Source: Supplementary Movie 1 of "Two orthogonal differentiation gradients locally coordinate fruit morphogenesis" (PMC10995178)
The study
The authors dissect Arabidopsis thaliana floral buds to expose the gynoecium (female reproductive organ), image the same organs by confocal microscopy every 24 h, segment and track surface cells in MorphoGraphX, and ask how growth and differentiation are coordinated across the organ's regions.

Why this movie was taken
It is part of the basic description of wild-type growth. Both panels show the same untreated organ surface as computed heat maps, not raw fluorescence. Left: area expansion of cells, 0% (blue) to 100% (red). Right: growth anisotropy, the ratio of expansion in the maximal and minimal growth directions, 1 (dark) to 1.6 (pale cyan). The organ's regions are the style at the top, the valves, and the replum between them. A clock in hours is printed (20.8 h in the first usable frame, 264.0 h in the last); zero is probably 2 days after gynoecium initiation. Frames between daily time points are probably interpolated. Scale bar 200 µm; its drawn length changes because the zoom changes.

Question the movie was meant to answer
How do the amount and directionality of cell growth vary across the gynoecium surface and over time?

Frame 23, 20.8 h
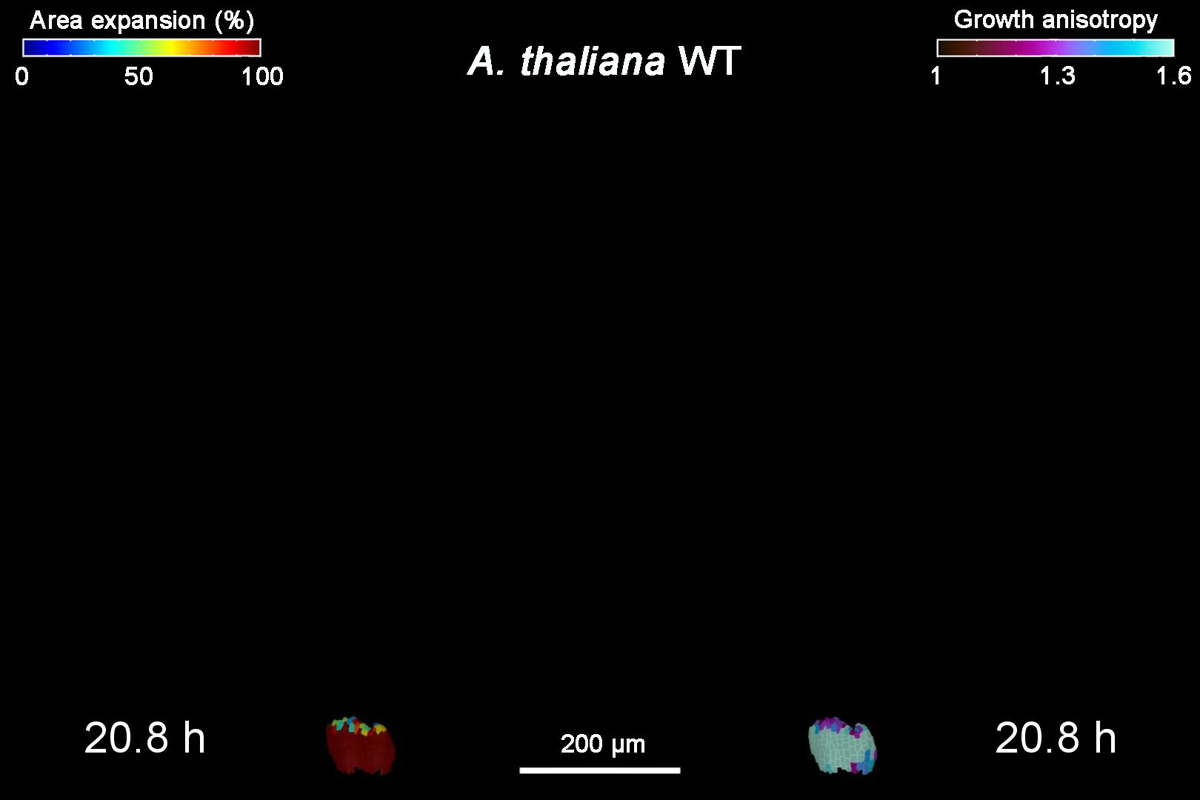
The Arabidopsis gynoecium arises from two congenitally fused carpels that grow as a hollow tube at the centre of the flower. Its apex matures into style and stigma, while the walls below form two valves (the future fruit walls), separated by the replum. Plant cells cannot migrate, so shape depends on how fast each cell's wall yields to turgor and in which direction; in other plant organs, aligned cellulose microfibrils channel that yielding along one axis, while divisions keep supplying cells. By tracking the same surface cells daily, the experiment asks where growth is fast or directional, and when regions diverge.

At 20.8 h the gynoecium is a young primordium, only about 85 µm across and nearly as tall. Most of its flank cells are growing very fast and directionally: they reach the top of both scales, at least doubling in area over the tracked day and expanding at least 1.6 times more in one direction than the other. These maps give no axis, but the study's companion movie of this organ shows that it is lengthwise: flank cells lengthen by roughly 60% or more, and mostly widen by only about 10–15%. Earlier clonal analysis also found lengthwise early growth throughout the gynoecium, slower near its apex and base (PMC5047655). Cells along the apical rim expand much less and more evenly, so growth is already graded along the organ. This slower rim may foreshadow stigma or style, but valve and replum do not yet differ clearly in growth.

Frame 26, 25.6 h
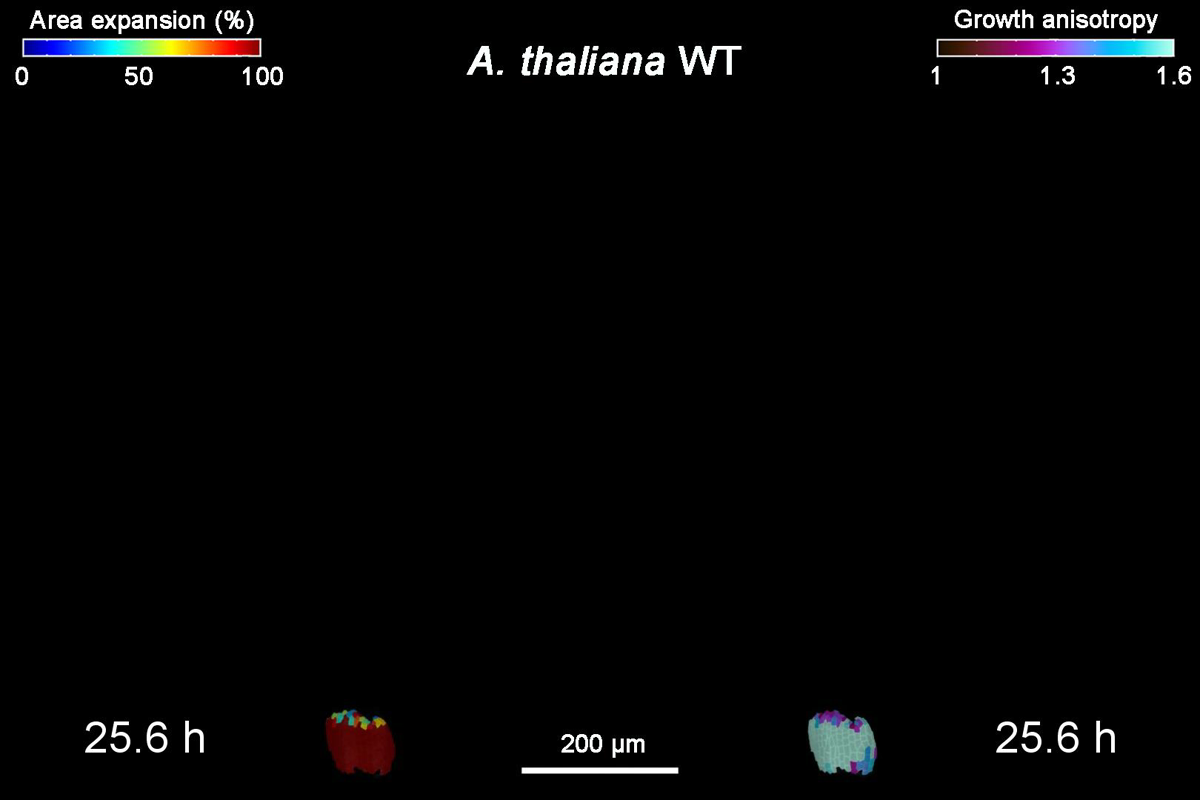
The gynoecium is lengthening more than it widens: the visible surface gains about 15% in height over these 4.8 h, while its width stays near 85 µm once the changing scale is allowed for. This fits the lengthwise direction of the flank cells' strong anisotropy, since sideways-directed growth would have broadened the tube instead. The walls of these cells probably yield lengthwise while resisting stretch around the circumference, but the movie shows neither cellulose nor microtubules.

The growth pattern itself has not visibly changed. Most flank cells remain at the top of both scales and the apical rim still expands less and more evenly, so most of the elongation comes from below the rim. Valve and replum remain indistinguishable. Because the intermediate shapes are probably interpolated, this constancy does not show that growth was steady hour by hour.

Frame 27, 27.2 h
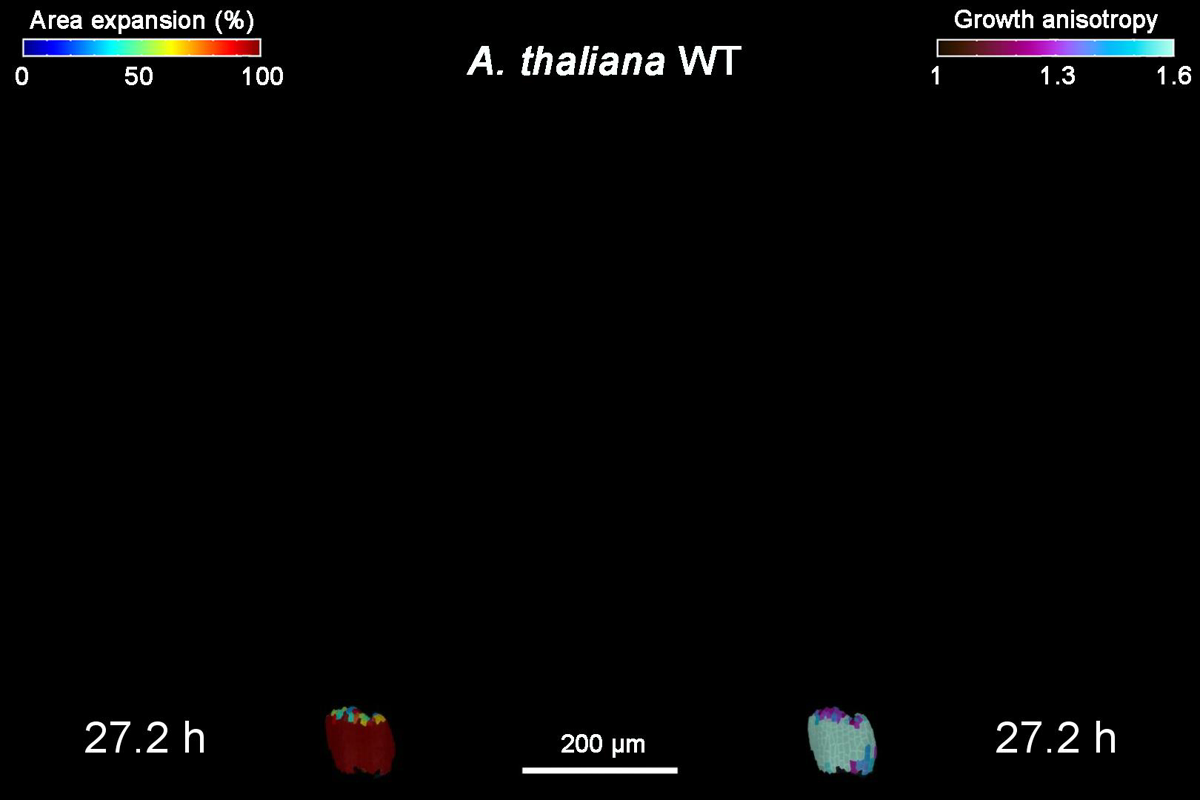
The gynoecium is still in the same growth phase: over these 1.6 h its outline gains at most a few micrometres and the regional pattern of growth holds. The cells keep the same mapped values because these maps probably summarise one daily interval, so this short step says nothing about whether growth itself was steady.

Not every flank cell is equally directional. A small group near the base, along one side, also reaches the top of the area scale but has clearly lower anisotropy, about 1.3 to 1.5. Growth amount and direction are therefore partly separable: these cells expand fast but more evenly, whereas most rim cells are both slower and less directional. The group is probably not just an edge error. In the companion map of the same organ, the whole flank on that side widens by about 25–30%, against roughly 10–15% elsewhere; saturated scales hide this asymmetry over most of the flank. Circumferential restraint may thus be weaker on one side, although curvature there could exaggerate the difference.

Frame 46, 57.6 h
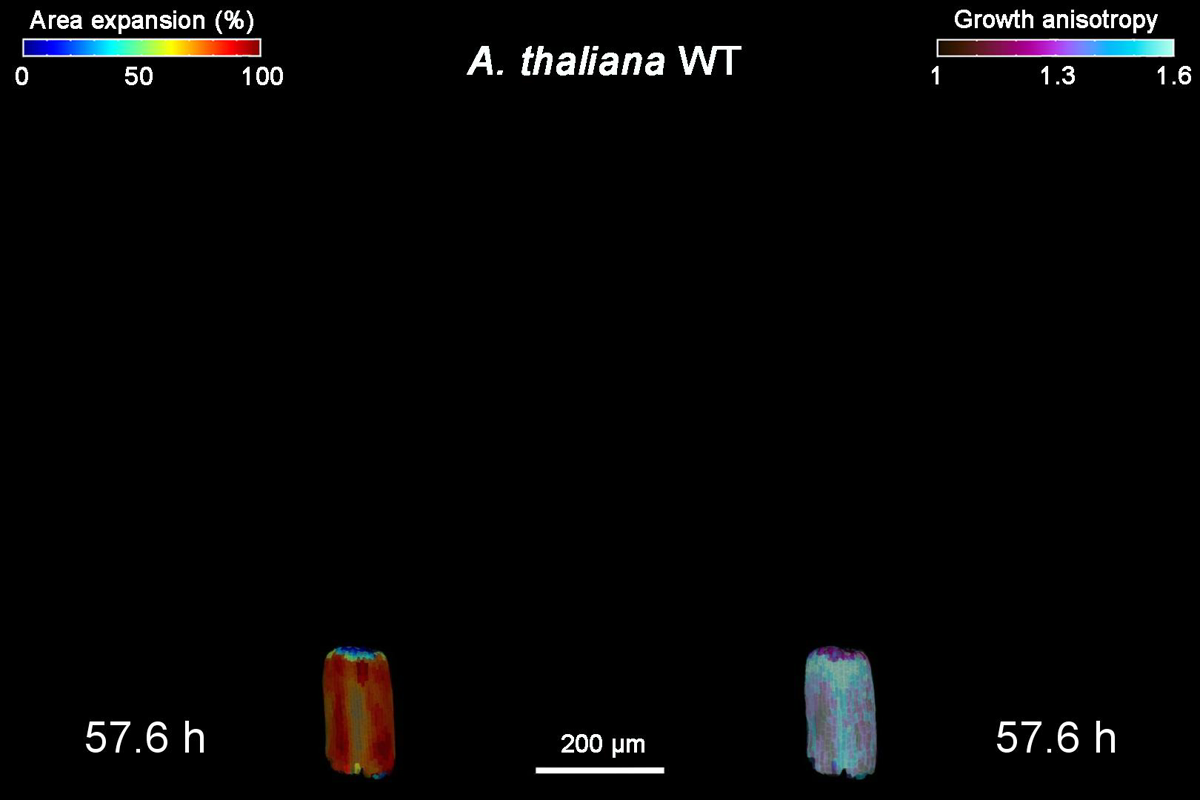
The gynoecium is turning from a squat primordium into a cylinder, and its regions begin to grow differently. In about 30 h the visible surface lengthens from roughly 90 to 205 µm but widens only about a quarter, as lengthwise anisotropy requires. Flank cells stay at the top of both scales until about 48 h. Then a median strip, probably the replum, expands less in area than the flanking, presumptive valve cells, while staying more anisotropic than much of them. Valve walls may be starting to yield more around the circumference, while replum walls remain more restrained sideways.

Earlier differences could have been hidden by saturated scales, and the blended values after 48 h probably reflect interpolation, so neither exact rates nor the onset can be read here.

Rim cells slow further, some to near-zero expansion, while cells just beneath stay strongly anisotropic; this fits early apical specification. The less anisotropic basal group is gone by about 43 h. In the companion map, extra widening along that flank falls from about 25–30% to 12–13% over the same time, so the asymmetry was probably transient.

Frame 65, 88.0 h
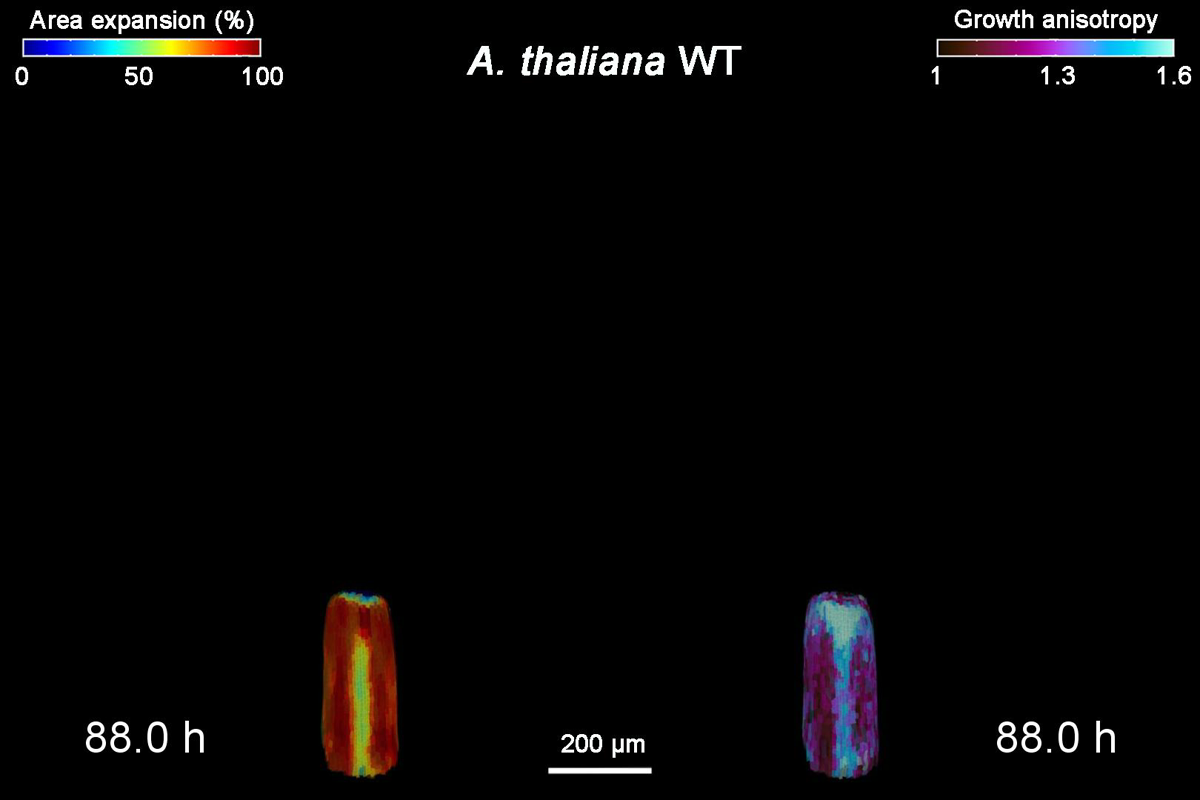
The gynoecium now has three distinct growth domains, and valve and replum differ mainly in widening. Valve cells still roughly double in area, after a patchy dip near 72 h, but their anisotropy falls to about 1.1–1.3. Replum cells expand only about 50–65%, with anisotropy near 1.4–1.5. The companion map of this organ separates the two directions: both tissues lengthen by nearly 50% per day, as attached tissues must to avoid shearing, while valves widen by about 30% and the replum by only about 5%. The organ agrees: it lengthens from about 205 to 360 µm and widens from about 110 to 145 µm. Valve walls have probably lost some circumferential reinforcement that replum walls retain, though neither is visible here. An earlier growth model likewise needed reduced circumferential growth in the replum to explain its elongated cell clones (PMC5047655).

Beneath the slow rim, cells combine fast expansion with anisotropy at the scale's maximum, especially above the replum. This zone is probably the presumptive style, and the rim more likely foreshadows stigma.

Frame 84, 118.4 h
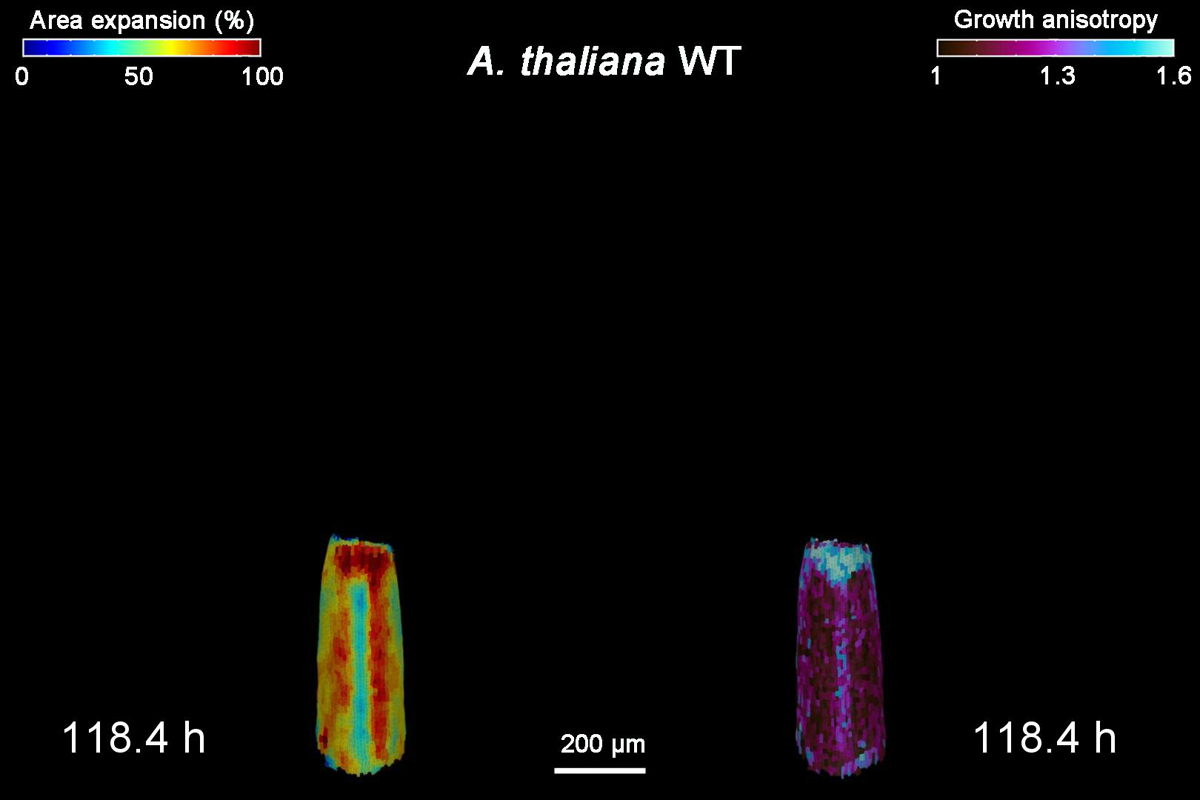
The ovary's growth is slowing while the presumptive style keeps growing fast, so peak growth becomes concentrated near the apex. Replum expansion falls to about 35–43% and much of the valve to 60–75%, with patchy faster bands of valve cells persisting beside the replum. Valve anisotropy drops to about 1.05–1.2, and replum anisotropy to roughly 1.2–1.35. The slowing is mainly a loss of elongation. In the companion map of this organ, lengthwise growth falls from about 50% to just over 30% per day in valve and replum alike, whereas valves still widen by about 30% and the replum by less than 10%. The organ fits this: it lengthens from about 360 to 525 µm and widens from about 145 to 200 µm, a greater proportional widening than before.

The style zone still roughly doubles in area with anisotropy near 1.6, so it lengthens strongly with little widening, helping to keep the apex narrower than the ovary. Its walls probably retain circumferential reinforcement as the ovary's weakens. The slower map describes growth after 96 h; daily sampling hides the true onset.

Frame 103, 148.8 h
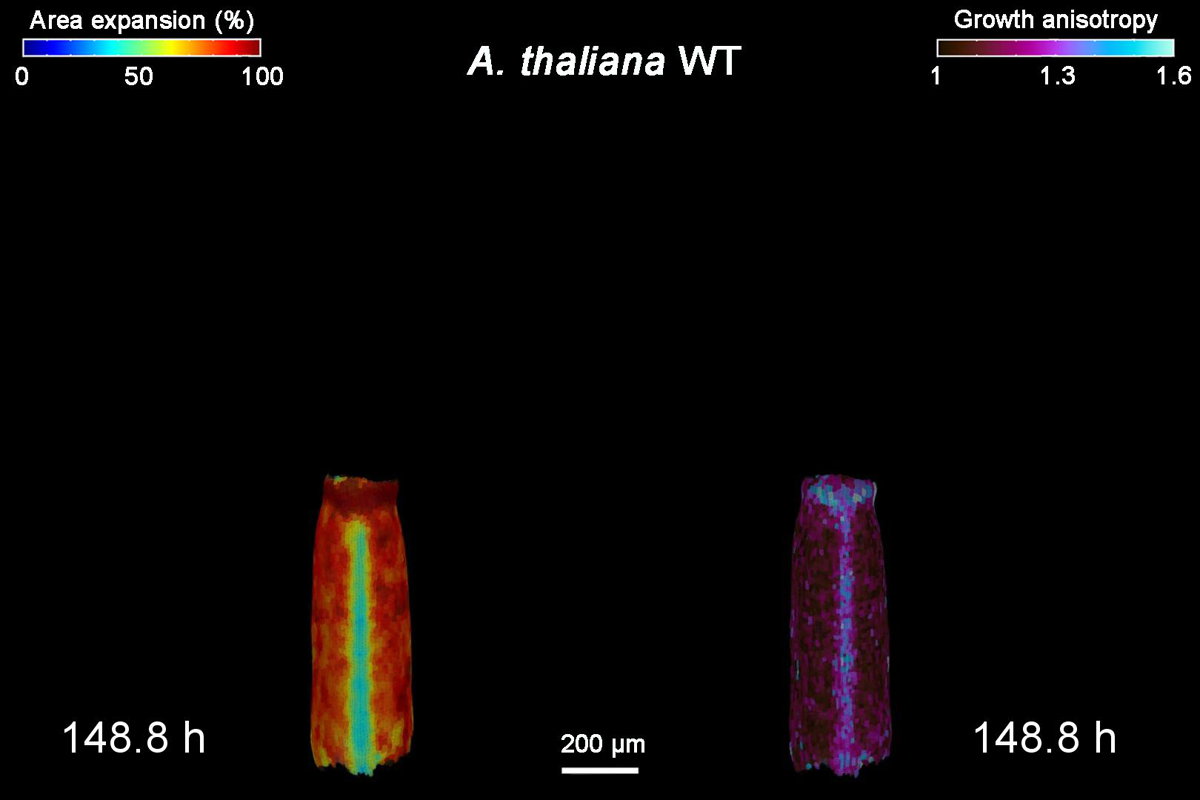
The ovary's growth accelerates again, so the slowing I described at 118.4 h was a temporary dip rather than the start of a decline. Valve cells recover to roughly 75–90% area expansion, more uniformly across the valve, with anisotropy only about 1.0–1.2. The replum stays at about 40–45%, but its anisotropy rises slightly, to roughly 1.3–1.4, sharpening the contrast. In the companion map of this organ both tissues again lengthen about 35% per day, while valves widen by nearly a third and the replum hardly at all along its midline. The organ agrees: it lengthens from about 525 to 790 µm and widens from about 200 to 270 µm. Valve cells therefore probably supply most of the added girth. The recovery in elongation is only partial, well below the roughly 50% per day before the dip.

The presumptive style now expands at the scale's maximum around its visible width, but less directionally, mostly about 1.2–1.5. It widens from about 140 to 195 µm, suggesting that circumferential restraint is easing there, and a shoulder now separates it from the ovary. Most of the slow rim disappears by 144 h; those cells may have accelerated or left the tracked surface.

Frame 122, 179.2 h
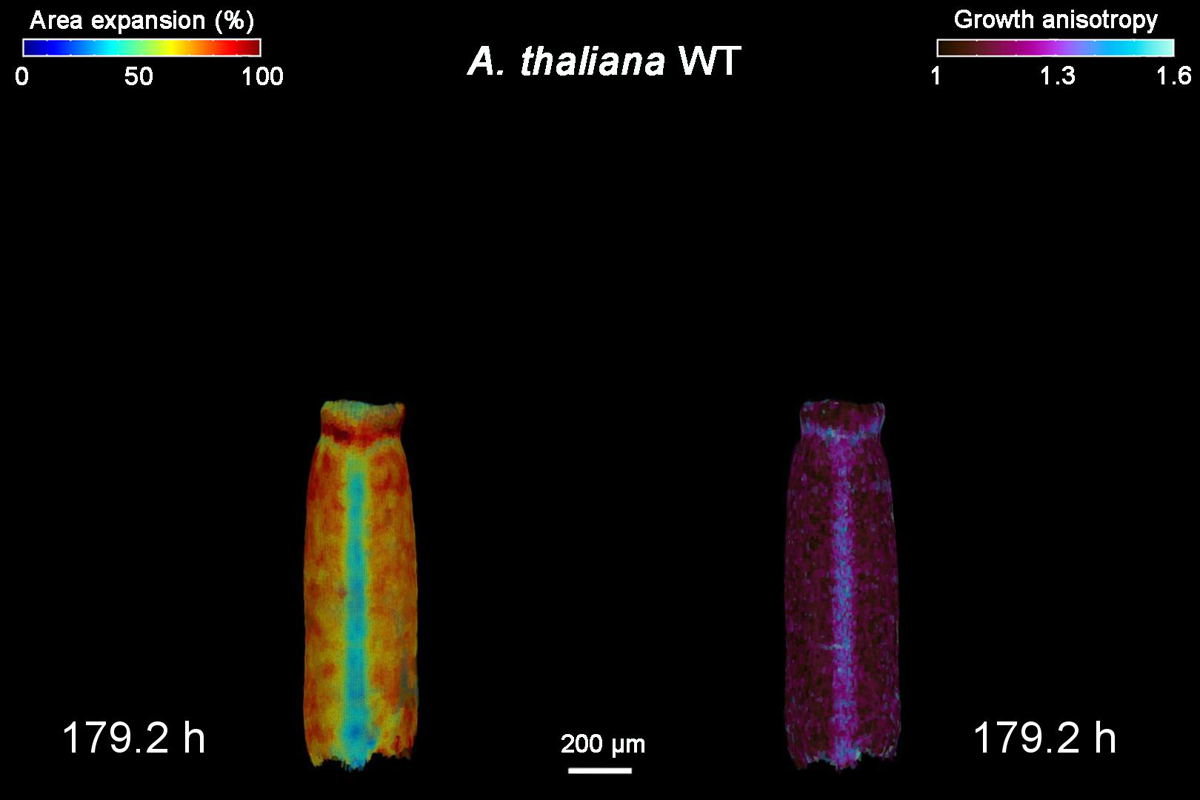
The presumptive style now splits into two growth zones, with slowing that begins at its apex. Upper style cells drop from near-doubling to about 50–60% area expansion and become almost isotropic (about 1.0–1.15), while a band at the style base still expands about 80–100%, with anisotropy near 1.25–1.4. Apical cells are probably maturing first and have lost most directional restraint; the basal band keeps lengthening the style, by roughly 50% per day in the companion map of this organ, against 20–30% at the apex. This change belongs to growth after 144 h, but daily sampling and interpolation hide its exact onset. The apex widens from about 195 to 260 µm, in keeping with more even growth.

Below, valve cells ease to roughly 65–80% expansion, and the replum to about 35–45%. Valve anisotropy stays near 1.0–1.2 and the replum's near 1.25–1.35, so their contrast in widening persists even as growth slows. The organ lengthens from about 790 to 1,160 µm and widens from about 270 to 360 µm, again with the valves probably supplying most of the girth.

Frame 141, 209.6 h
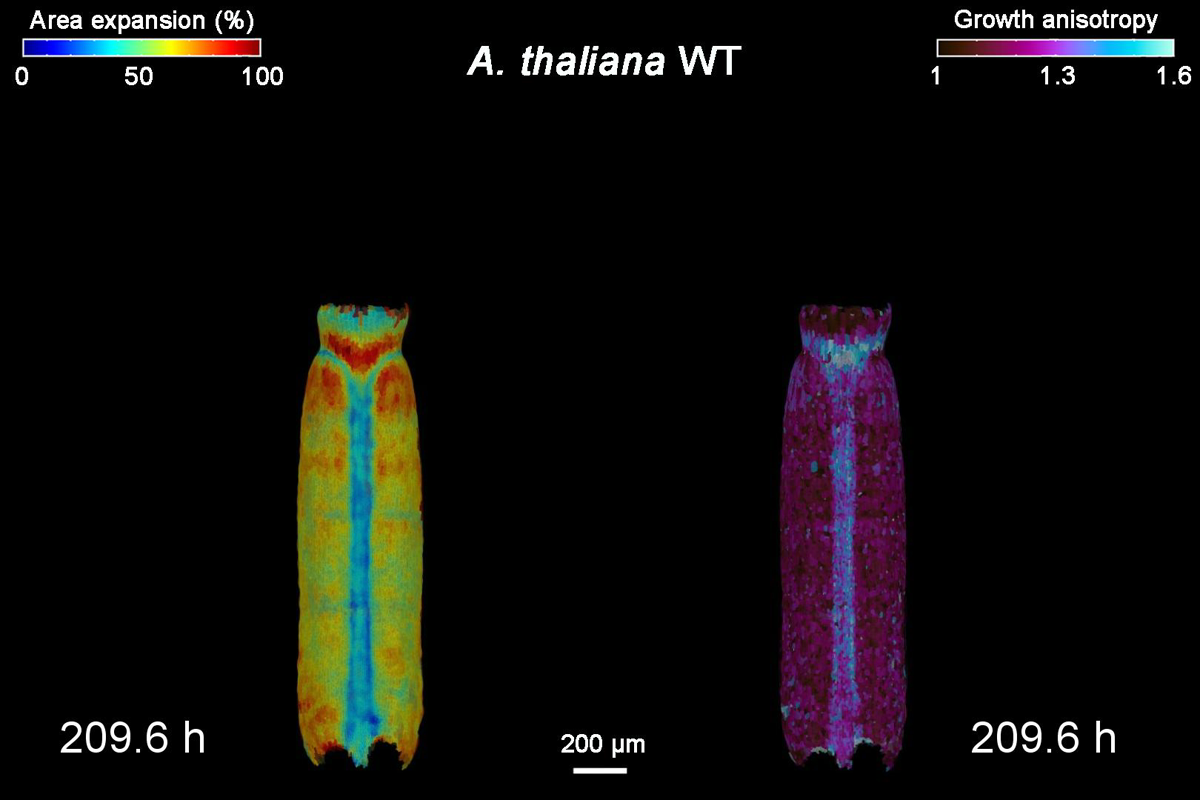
The gynoecium is sharpening its regional boundaries while ovary growth slows. Most valve cells ease to about 55–65% area expansion, but cells at the valve tops and in small basal patches stay faster, near 75–90%. A narrow strip of slower cells now arches from the replum over each valve shoulder, separating valve from style; it probably marks a boundary tissue continuous with the valve margin.

The valve's slowing is mainly a loss of widening. In the companion map of this organ, valve widening falls from about 27% to 19% per day, while lengthwise growth holds at about 33% in valve and replum. The replum falls to about 25–35% area expansion, with anisotropy near 1.3–1.4, so it barely widens. The organ lengthens from about 1,160 to 1,720 µm and widens from about 360 to 470 µm.

The style's two zones diverge further. Upper cells slow to about 40–55% and remain almost isotropic, while a basal wedge above the replum still expands about 75–90% and becomes more anisotropic, reaching 1.5–1.6. Its cells probably keep or regain circumferential restraint, elongating the style from its base as the apex matures. A few cells on the extreme apical edge expand as much as 100%; they may be early stigmatic papillae or tracking errors at the edge.

